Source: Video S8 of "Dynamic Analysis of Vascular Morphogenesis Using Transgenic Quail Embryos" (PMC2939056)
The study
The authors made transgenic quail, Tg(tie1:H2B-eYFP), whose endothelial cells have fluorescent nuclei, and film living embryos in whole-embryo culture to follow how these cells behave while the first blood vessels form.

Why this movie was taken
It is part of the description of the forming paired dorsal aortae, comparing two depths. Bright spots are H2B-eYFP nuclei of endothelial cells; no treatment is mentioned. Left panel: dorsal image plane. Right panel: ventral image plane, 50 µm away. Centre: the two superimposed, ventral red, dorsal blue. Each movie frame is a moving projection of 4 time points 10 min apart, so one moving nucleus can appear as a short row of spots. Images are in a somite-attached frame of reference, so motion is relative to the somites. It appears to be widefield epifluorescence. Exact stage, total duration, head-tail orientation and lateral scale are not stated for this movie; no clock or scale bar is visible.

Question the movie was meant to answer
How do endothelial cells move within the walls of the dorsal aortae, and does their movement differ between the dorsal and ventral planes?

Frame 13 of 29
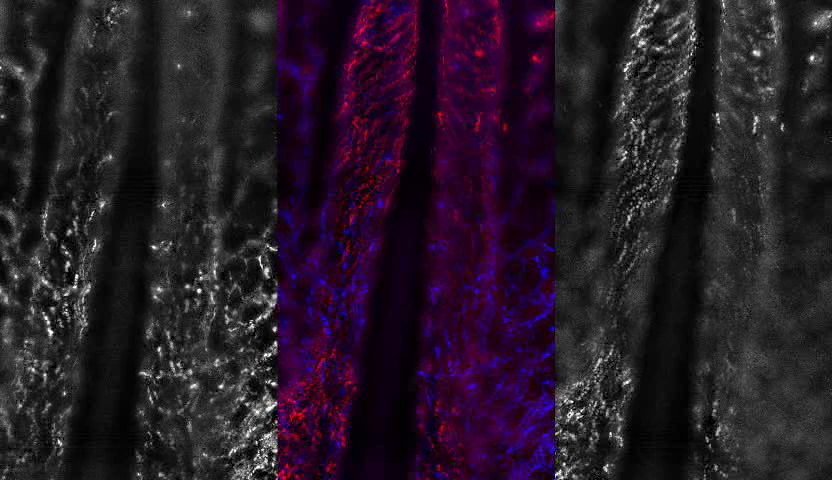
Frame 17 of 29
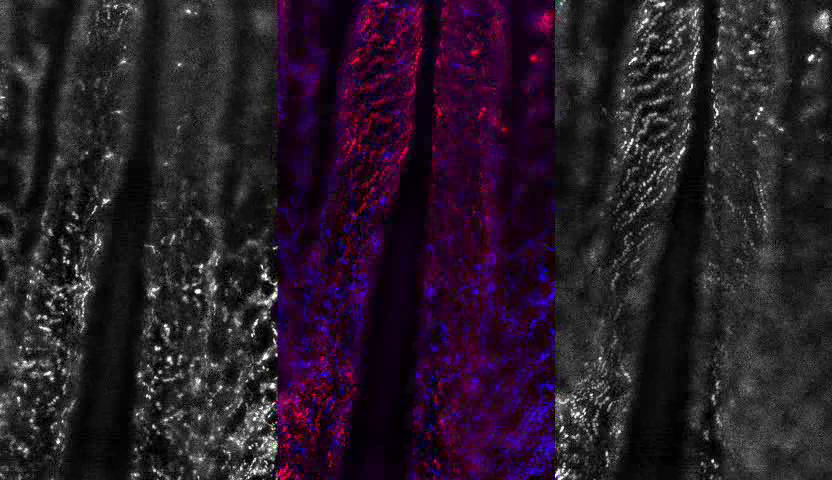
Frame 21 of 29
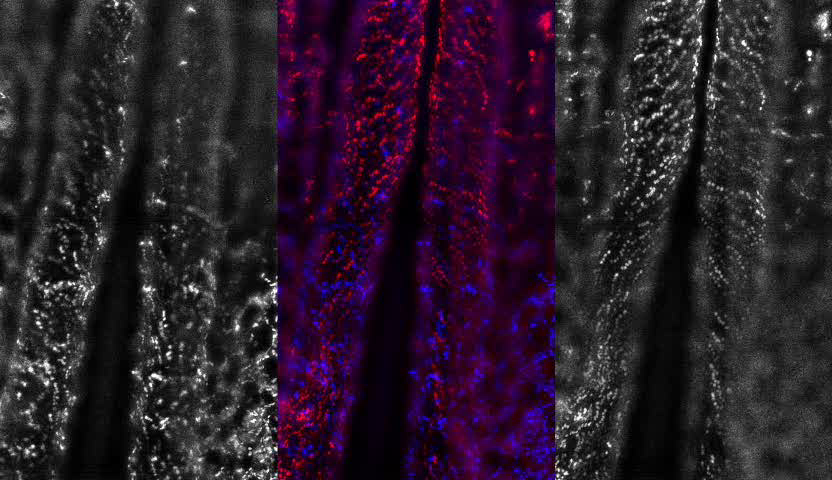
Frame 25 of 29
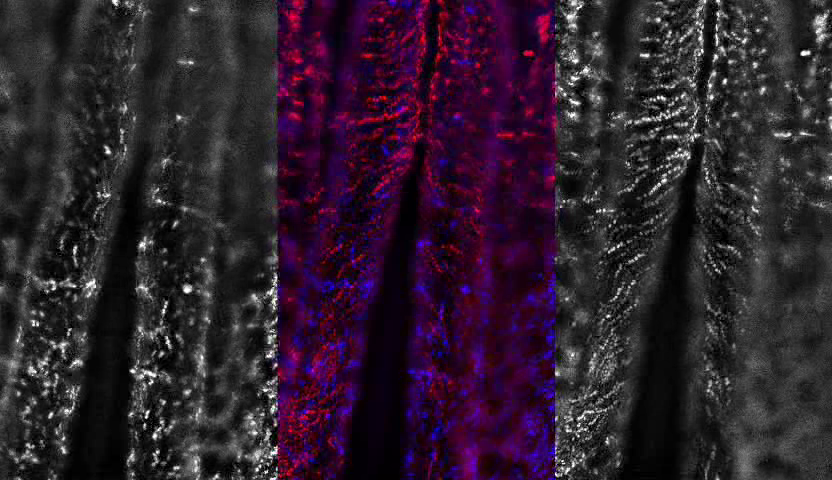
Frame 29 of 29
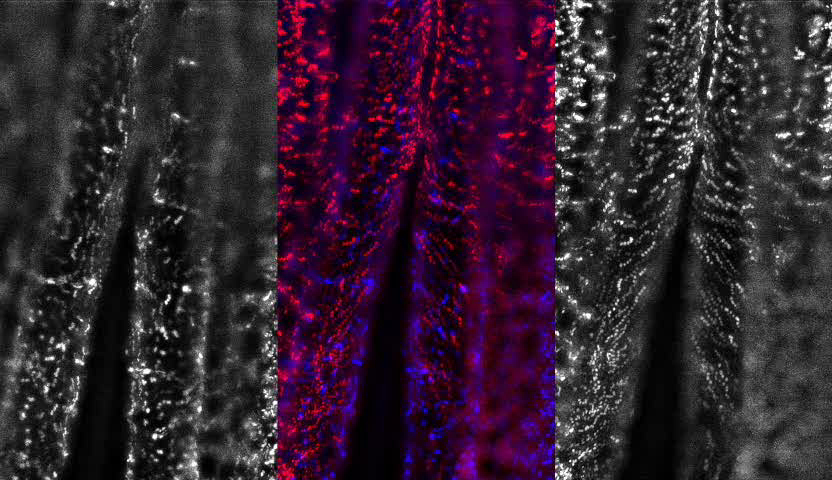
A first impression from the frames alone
The gap is first bridged at an intermediate level, leaving a slit headward of it. Seen: by frames 26–29 nuclei from the two sides meet at one level, while a thin dark slit lined by nuclei persists headward and the wider nucleus-free wedge lies caudally. Inference: closure may start at a discrete contact and spread both ways, instead of zipping smoothly from the headward border of the field. My earlier notes described only headward-before-caudal narrowing. Overlapping nuclei in widefield do not prove joined walls or a shared lumen.

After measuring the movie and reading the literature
Paired aortae meet mid-view, leaving a slit
In one quail embryo (one event), the gap between the two forming aortae first fills with cell nuclei at one level partway down the view, while a narrow slit just headward and a wider wedge tailward stay open.

What cannot be tested comes first: whether the walls join, whether a lumen is shared, and whether a second embryo does the same. This is one event in one embryo, seen in the last four of 29 frames.

The two dorsal aortae form on either side of the midline and later fuse. Here their medial margins come together just before filming ends. The reader's observation is right. The gap begins narrowest headward, with rows 100-140 more than twice as wide; by about frames 22-23 those rows have overtaken. From frame 26 bright peaks occupy the midline there: about one, rising to five by frame 29, against none in the slit or the caudal wedge. Gap brightness relative to its walls rises from 0.12 to 0.94 in rows 120-140 but only from 0.06 to 0.14 in the slit, whose width stays at 11 px. The ratio guards against general brightening.

Some results pull the other way. In rows 100-120 the gap partly reopens by width and valley intensity in frame 29. Local contrast at the slit is slightly below that at the contact in frames 23-25, though above it in frame 29. Block-like edges coincide with the contact rows. The dark tile-like band that lay here early had moved caudally, but small stitching errors are not excluded. Overlap of two walls at different depths would look the same.

The interpretation is partly supported. A discrete first meeting place within this field is likely. Spread in both directions is not shown: the headward edge of the contact is flat while filling extends somewhat caudally. The top of the field narrows on its own, with about one midline peak in the last frame, a weak hint of a second closing site. What lies further headward is unseen.

Chains of ventral nuclei point towards the contact from both sides; this is seen by eye, because the motion measurement failed. The paper relates medial ventral streaming to the aortae approaching each other, but the text read and Figure 5 do not describe contact. That streaming causes this contact is untested.

None of four opened movies tests repetition. S6 is almost certainly this embryo earlier; S7, S9 and S10 end with the gap open.

Bird aortae fuse by HH13, and in mouse fusion starts in the middle and runs tailward. A middle start is thus not new. What remains is a slit left headward of the first meeting place, not found in ten searches of an incomplete collection.

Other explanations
1. Overlap in projection without wall contact (about 40%, compatible with the seen pattern). Widefield planes 50 µm apart cannot separate stacked walls; not excluded.
2. Focus effect hiding a closed slit (about 12%). Against: slit stays dark with sharp nuclei on both sides, and contrast in rows 60-95 is 29.9 in frame 29 against 19.9 and 24.0 in the contact rows. For: in frames 23-25 it was slightly lower (20.8-22.4 against 20.2-25.4).
3. Tile-seam or compression artefact (about 12%). The movie is probably from stitched fields (general Methods), and a dark row band lay near row 140 in frame 1. Against, by eye: the band is near rows 176-205 in frames 11-19, and an edge lies near row 235 in frame 23. A step near the midline (column about 149, frame 1) was not traceable late, so small stitching errors are not excluded. Block-like edges at rows 112-140 coincide with the contact; they look like compression but this was not proven.
4. Late brightening filling a fixed gap (about 3%). Mean rises 43.3 to 52.7 (frames 22-29), but the change in ratio is local.
5. Smooth headward-to-caudal zip inside the field (about 5%). Contradicted by the persistent slit; the aortae above the field may nevertheless already be joined.

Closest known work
Nearest opened: PMC7986287 (passages): mouse; unfused aortae at E9 and at E9.5 'the start of fusion at the midline, from the middle of the embryo to the tail'. Same: fusion begins in the middle. Differs: mouse, separate stages, no local contact with a headward slit. Left as new: in 1 quail embryo, a local first meeting with an open slit just headward, seen over time in projection.
PMC2939056 (opened): same movie; approach described, no contact or slit.
PMC7717972 (opened, passages): bird aortae fuse into one tube at HH13; no local order.
PMC5400512 (opened, passages): newly fused chick aorta in sections; no order of closure.
PMC13680966 (opened, passages): chick spinal neural folds close by multiple 'button' contacts with gaps; similar geometry, different tissue.
A study of an anteroposterior wave of notochord inhibitor loss during aortic fusion is recalled from memory; the search did not return it, so it was not read.

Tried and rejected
Free minimum-intensity path slipped into the right aorta in frames 27-29; those widths were discarded for the confined path. Early confined-path ratios (frames 15-17, rows 140-250, 0.31-0.67) come from a path trapped off the true gap edges and were not used. Window correlation gave near-zero displacement everywhere, probably because the projection repeats positions; stream direction is therefore only seen by eye, not measured. S7 widths are noisy and unused. Row-step seam search was dominated by nuclei and block edges. First embryo match gave no output; the smaller one worked. S7 against S8 gave r=0.36 (null 0.23-0.24): same embryo or not is unresolved.

